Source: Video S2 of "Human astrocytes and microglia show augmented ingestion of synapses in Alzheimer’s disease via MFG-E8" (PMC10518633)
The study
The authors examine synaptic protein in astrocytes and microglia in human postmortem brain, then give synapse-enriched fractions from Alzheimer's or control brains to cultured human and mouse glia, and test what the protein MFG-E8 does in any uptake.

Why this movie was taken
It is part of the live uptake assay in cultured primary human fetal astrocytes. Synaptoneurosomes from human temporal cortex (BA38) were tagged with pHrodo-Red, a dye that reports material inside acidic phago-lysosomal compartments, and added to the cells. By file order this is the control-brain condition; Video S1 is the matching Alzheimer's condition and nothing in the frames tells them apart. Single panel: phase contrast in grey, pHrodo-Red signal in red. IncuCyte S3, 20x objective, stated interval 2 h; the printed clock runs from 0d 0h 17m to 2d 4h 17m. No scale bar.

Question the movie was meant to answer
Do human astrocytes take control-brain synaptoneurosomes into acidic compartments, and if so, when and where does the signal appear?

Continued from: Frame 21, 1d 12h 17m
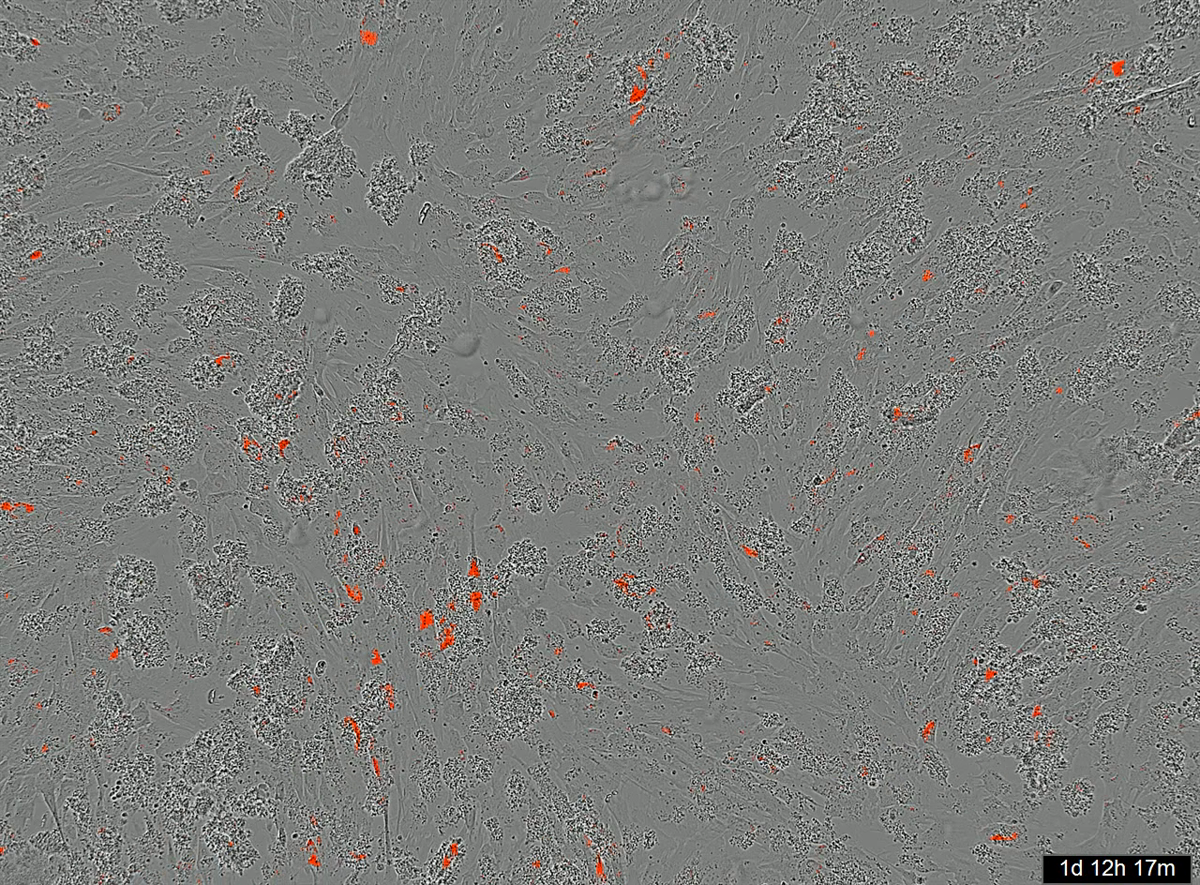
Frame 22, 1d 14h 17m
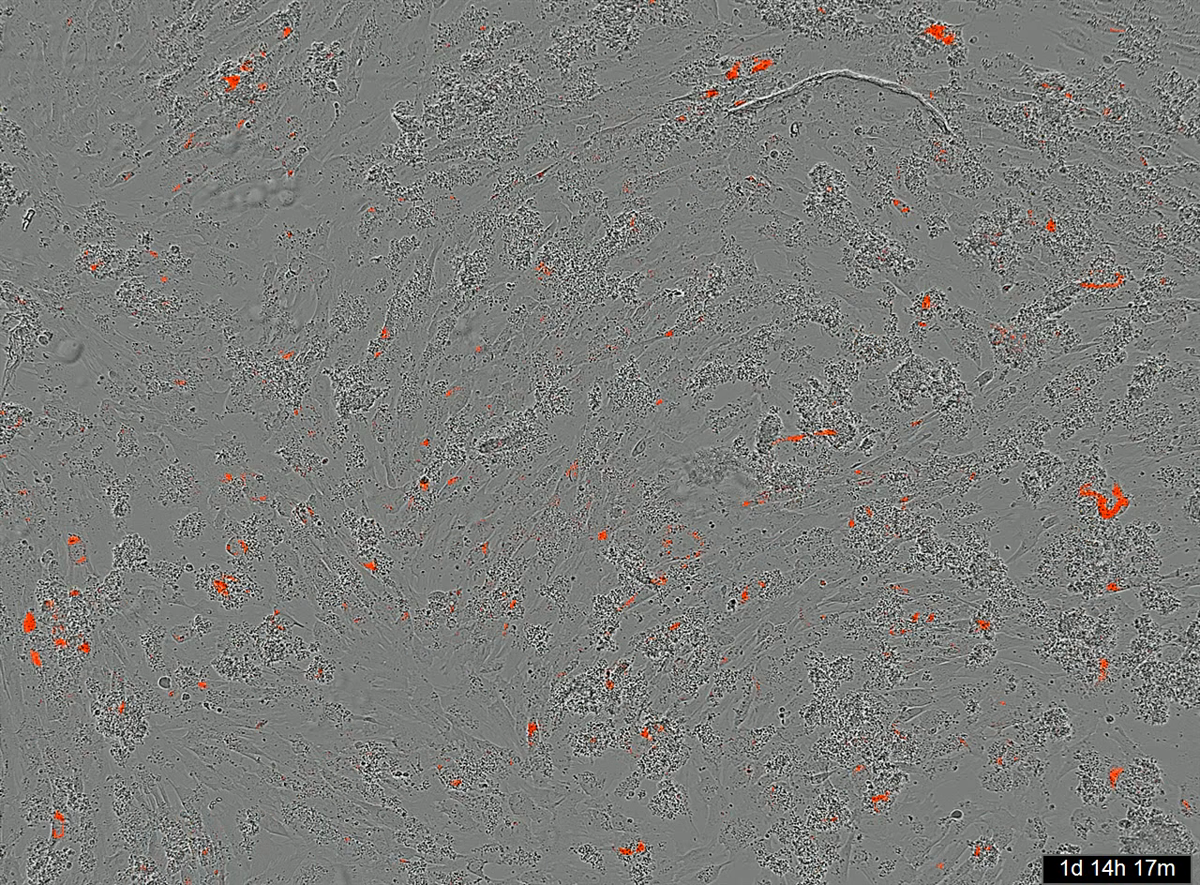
The astrocytes keep rearranging acidified cargo, with a few local gains but no clear rise across the sheet. The imaged area has moved sideways by about a third of its width, so the large branched patch and long streaks now at the right belong to newly visible cells, and losses on the left are cells out of view.

Where the field overlaps, most larger deposits can be matched, showing that the cells retain them. At the two separated dense bodies, pHrodo signal now caps both ends of a pale oval slightly higher up. If this is the same cell, its phagolysosomes probably split around one nucleus, which favours that reading over two cells parting. To the right, a compact patch has become denser within its clump, and a partial ring surrounds a rounded body where little signal lay before. Further acidification or an arriving loaded cell could explain either.

Most clumped material remains dark.

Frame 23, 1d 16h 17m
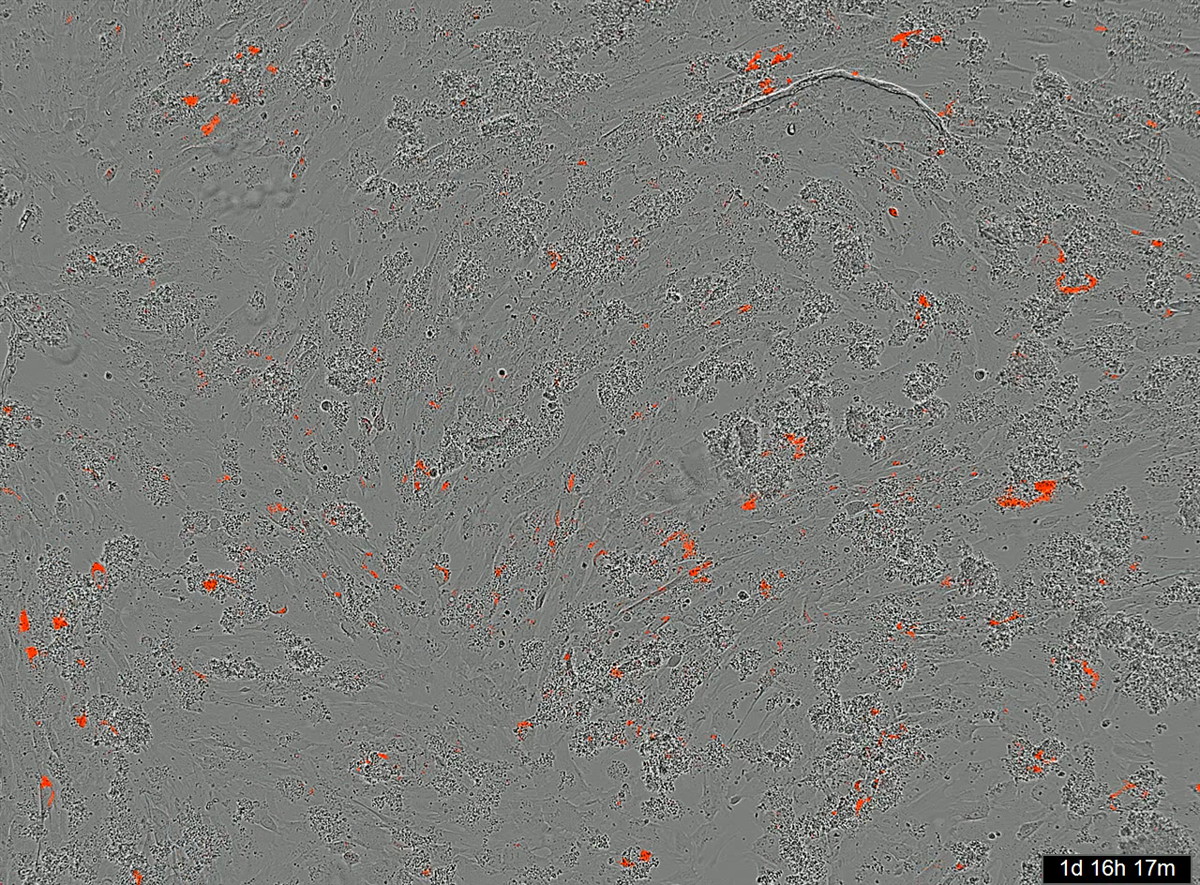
The astrocytes are still gaining acidified cargo as they move and repack it: the area with pHrodo signal grows by about a fifth, with gains in most parts of the sheet. The imaged field is nearly still, so these changes are real.

The large branched patch, seen from a newly visible cell at 14 h, shifts sideways and becomes a broad crescent along a clump's lower edge. The streak above it also curls into a deep crescent, with a thin arc now beside it. Loaded cells probably migrate and change shape, carrying their phagolysosomes as a set. Another long streak is gone, and a compact, branched patch lies nearby inside the clump, so that cell may have shortened or moved.

Near the centre, a faint, speckled ring gives way to denser patches, probably as more cargo acidifies or small phagolysosomes cluster. Elsewhere, a dense patch thins and one at the upper left is replaced by several dispersed deposits. Clumps shift, but most material stays dark.

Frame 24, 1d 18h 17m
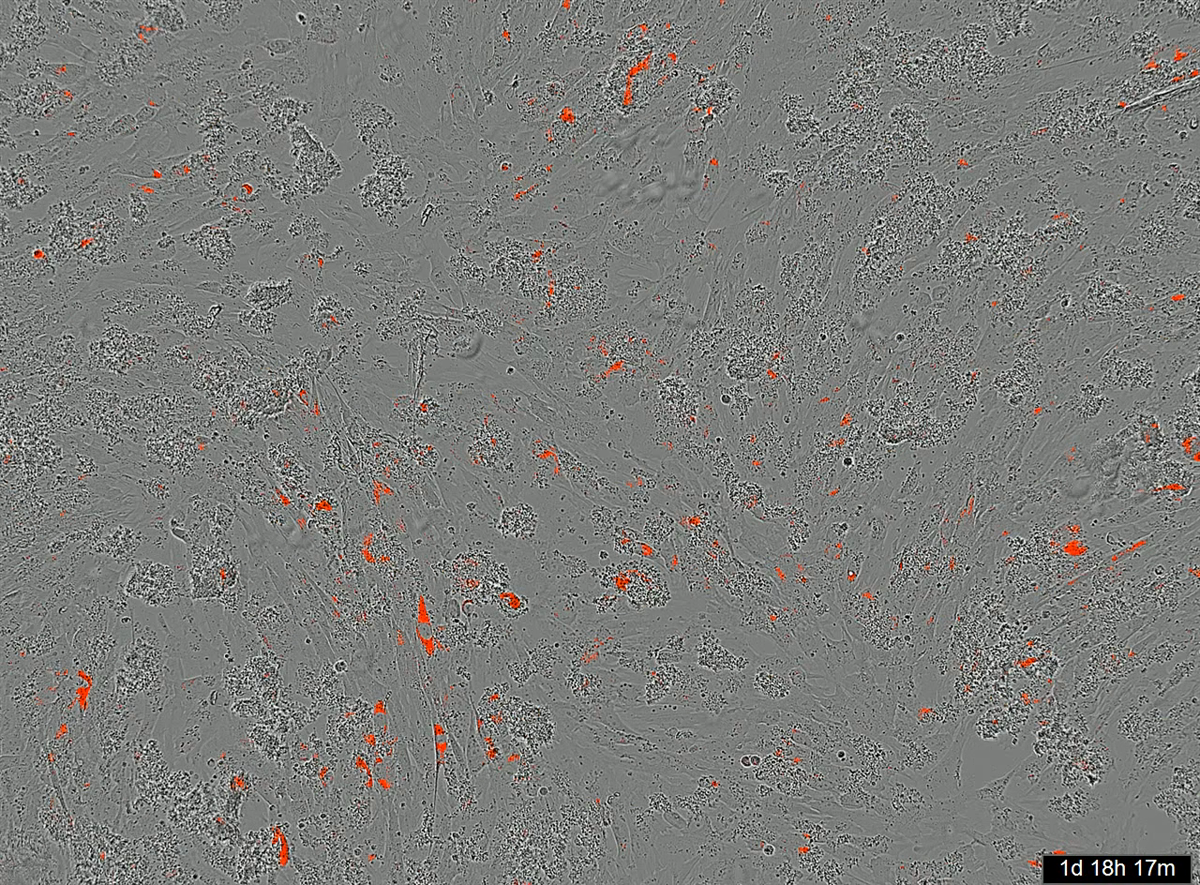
The astrocytes are keeping and repacking their acidified cargo while its amount still grows: where the two views overlap, the area with pHrodo signal is about a fifth larger and deposits are more numerous. The imaged area has moved back sideways by about a third of its width, so the loaded cells now at the left have come back into view, and the broad crescents lost at the right are out of view.

In the overlapping region, two dense bodies on an aligned strand sit at opposite ends of a pale oval, probably one nucleus flanked by phagolysosomes. This again favours one cell over two. Below it, signal around another oval has moved along the strand and now lies at both ends, as expected if an elongated cell is migrating.

The dispersed deposits near the top have gathered into a dense band in their clump, so that dispersal was reversible. A central arc has also condensed into a compact patch. A faintly speckled site now holds a bright patch, probably through further acidification or clustering. Most clumped material remains dark.

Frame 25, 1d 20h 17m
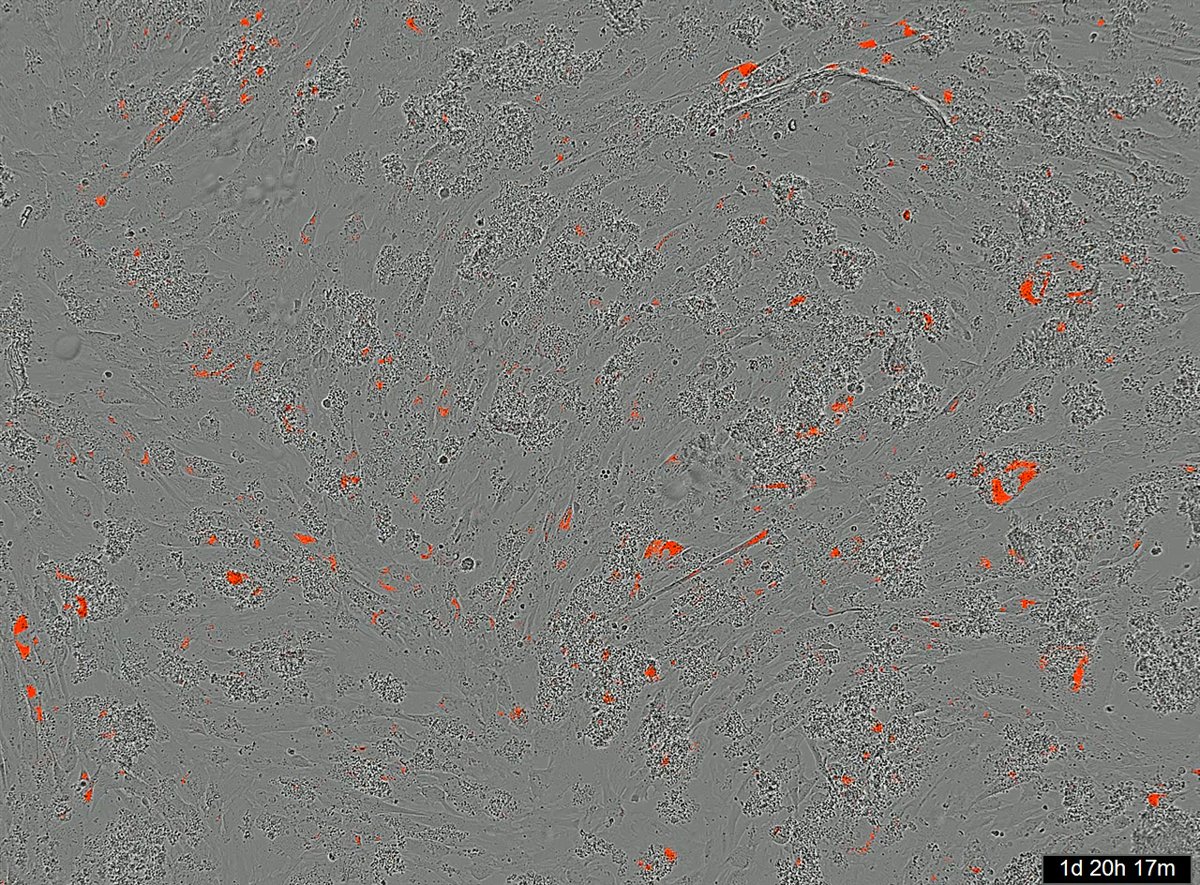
The astrocytes keep carrying and repacking acidified cargo, again with no clear sheet-wide rise. The imaged area has jumped by about a third of its width, so the partial rings and dense patches at the right belong to cells entering view, some perhaps the loaded cells lost at 18 h; they are not new uptake.

In the overlap, the dense band near the top has broken into scattered puncta along its clump, and the compact patch beside it is now a beaded streak parallel to neighbouring cells. Phagolysosomes probably spread again as cells stretch, showing that such packing can reverse. By contrast, the dense patch in the clump near the centre persists and broadens, while the streak beside it now lies along a long, straight process, suggesting that cargo extends into astrocyte processes.

Among the newly visible cells, one holds thick deposits around a pale centre, probably a nucleus. Heavy loading therefore remains uneven between cells, and most clumped material stays dark.

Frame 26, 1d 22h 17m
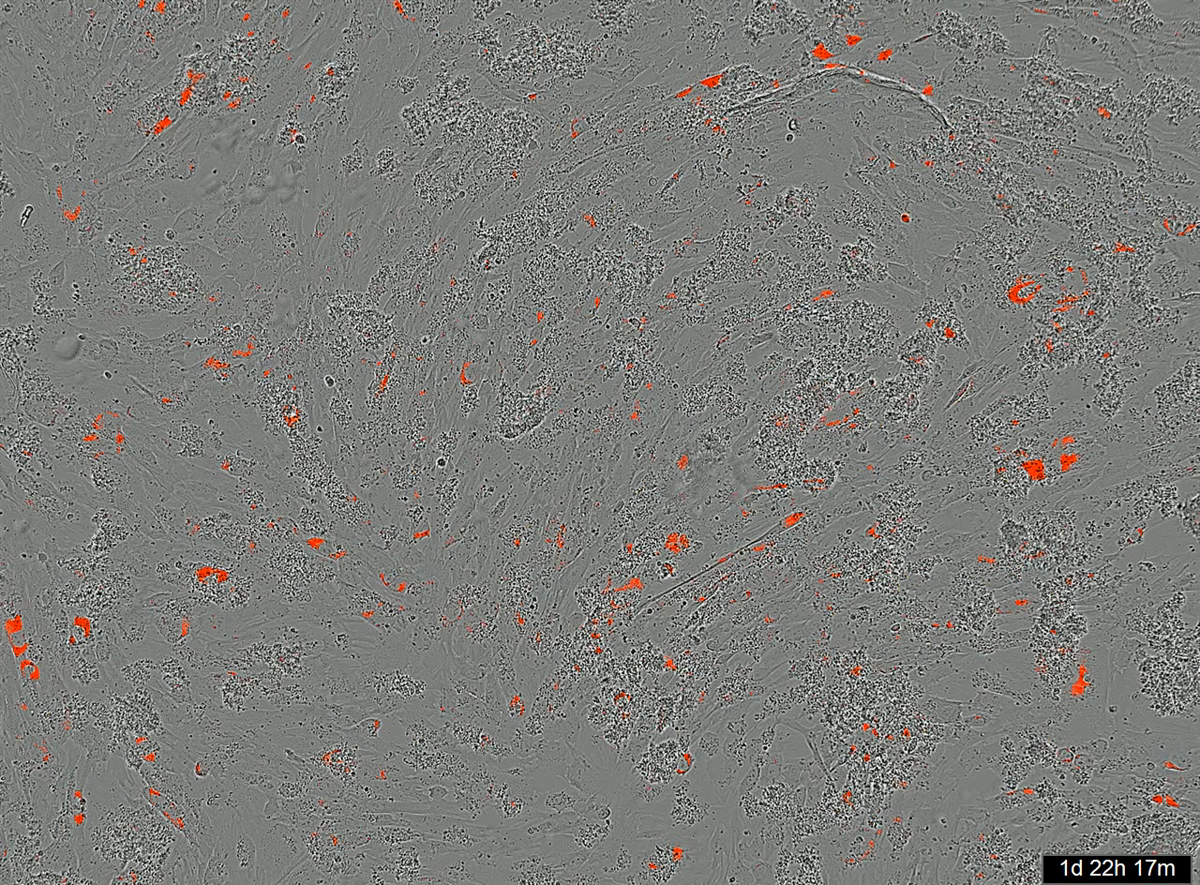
The astrocytes keep moving and repacking acidified cargo while adding slowly to it: the area with pHrodo signal rises by roughly a seventh, with small gains in most parts of the sheet. The field is nearly still, so these changes are real.

The heavily loaded cell on the right no longer shows thick deposits around one pale centre. Two dense patches now lie apart, one in the clump and one beyond its edge, either from two overlapping cells parting or from one cell's phagolysosomes splitting. On the left, puncta now ring a pale space where only a few lay before, probably a nucleus with cargo gathering or acidifying around it.

Near the centre, the broad patch gives way to a speckled rosette and a separate deposit. The long, straight process reaches farther, and its dense deposit has advanced with the tip. This fits cargo carried in an extending process, although it may instead sit in a slender migrating cell body.

One clump opens around a pale oval edged by signal, probably a cell pushing material aside. Most clumped material stays dark.

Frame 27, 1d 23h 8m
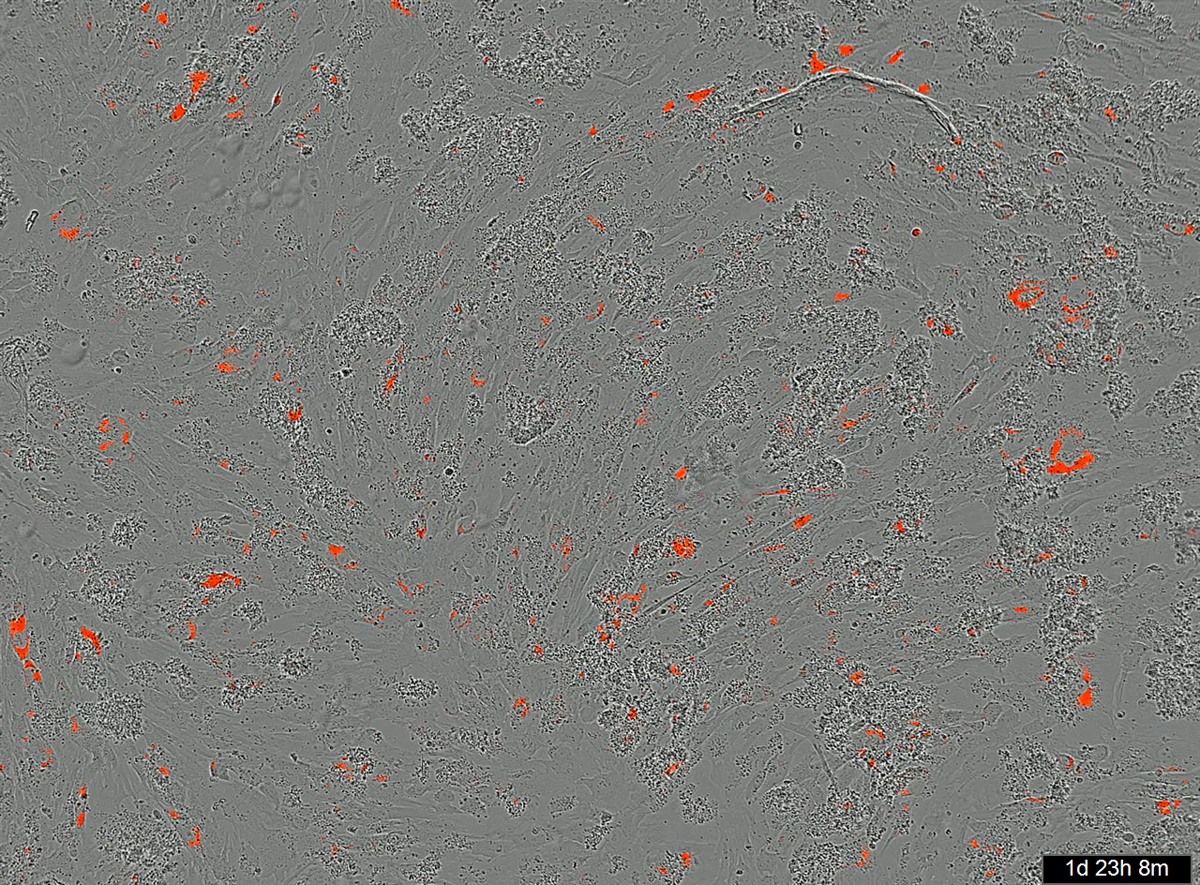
The astrocytes are repacking acidified cargo fast enough to see within 51 minutes, with no clear change in total pHrodo signal. In the heavily loaded cell on the right, the two dense patches have given way to a nearly closed ring around a pale oval, probably the nucleus, thickest along one side. This favours one cell whose phagolysosomes separate and regather over two overlapping cells parting, although the gap between frames leaves two cells possible. Motor-driven transport along microtubules, together with changes in cell shape, could move organelles this quickly.

On the left, the ring of puncta has become fewer, denser deposits around its pale centre, probably by clustering, and a crescent in a lower clump has flattened into an elongated patch. By contrast, the speckled rosette keeps its form, and the deposit at the tip of the long process has barely advanced, so cells differ in how actively they rearrange cargo. Most clumped material remains dark.

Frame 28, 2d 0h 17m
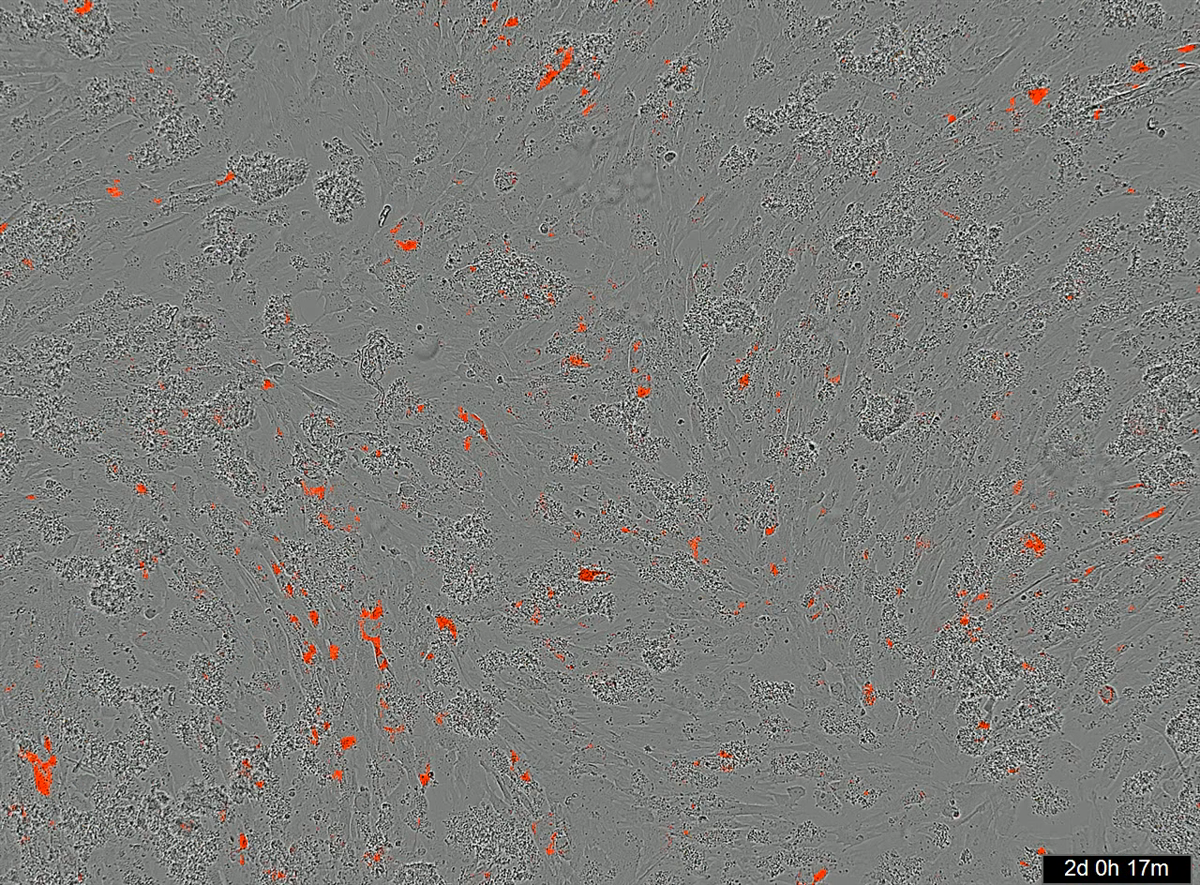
The astrocytes keep holding and repacking acidified cargo over these 69 minutes, with no clear rise where the views overlap. The imaged area has jumped by about a third of its width, so the dense column of deposits and the large branched patch at the left belong to cells entering view, not new uptake. The heavily loaded cell that formed a nearly closed ring is out of view, so the one-cell reading cannot be tested further here.

A cell formerly at the left edge keeps its deposits, now framing a wider pale space, probably its nucleus, with a tail along a narrow extension. Deposits that surrounded another pale centre have closed into a short line, and an elongated patch has shortened within its clump. Clustering or changing cell shape could explain both. The deposit at the long process's tip barely moves. The nearby speckled rosette keeps most of its signal but becomes an irregular, denser patch, while an arc just below it breaks into fewer pieces. Most clumped material remains dark.

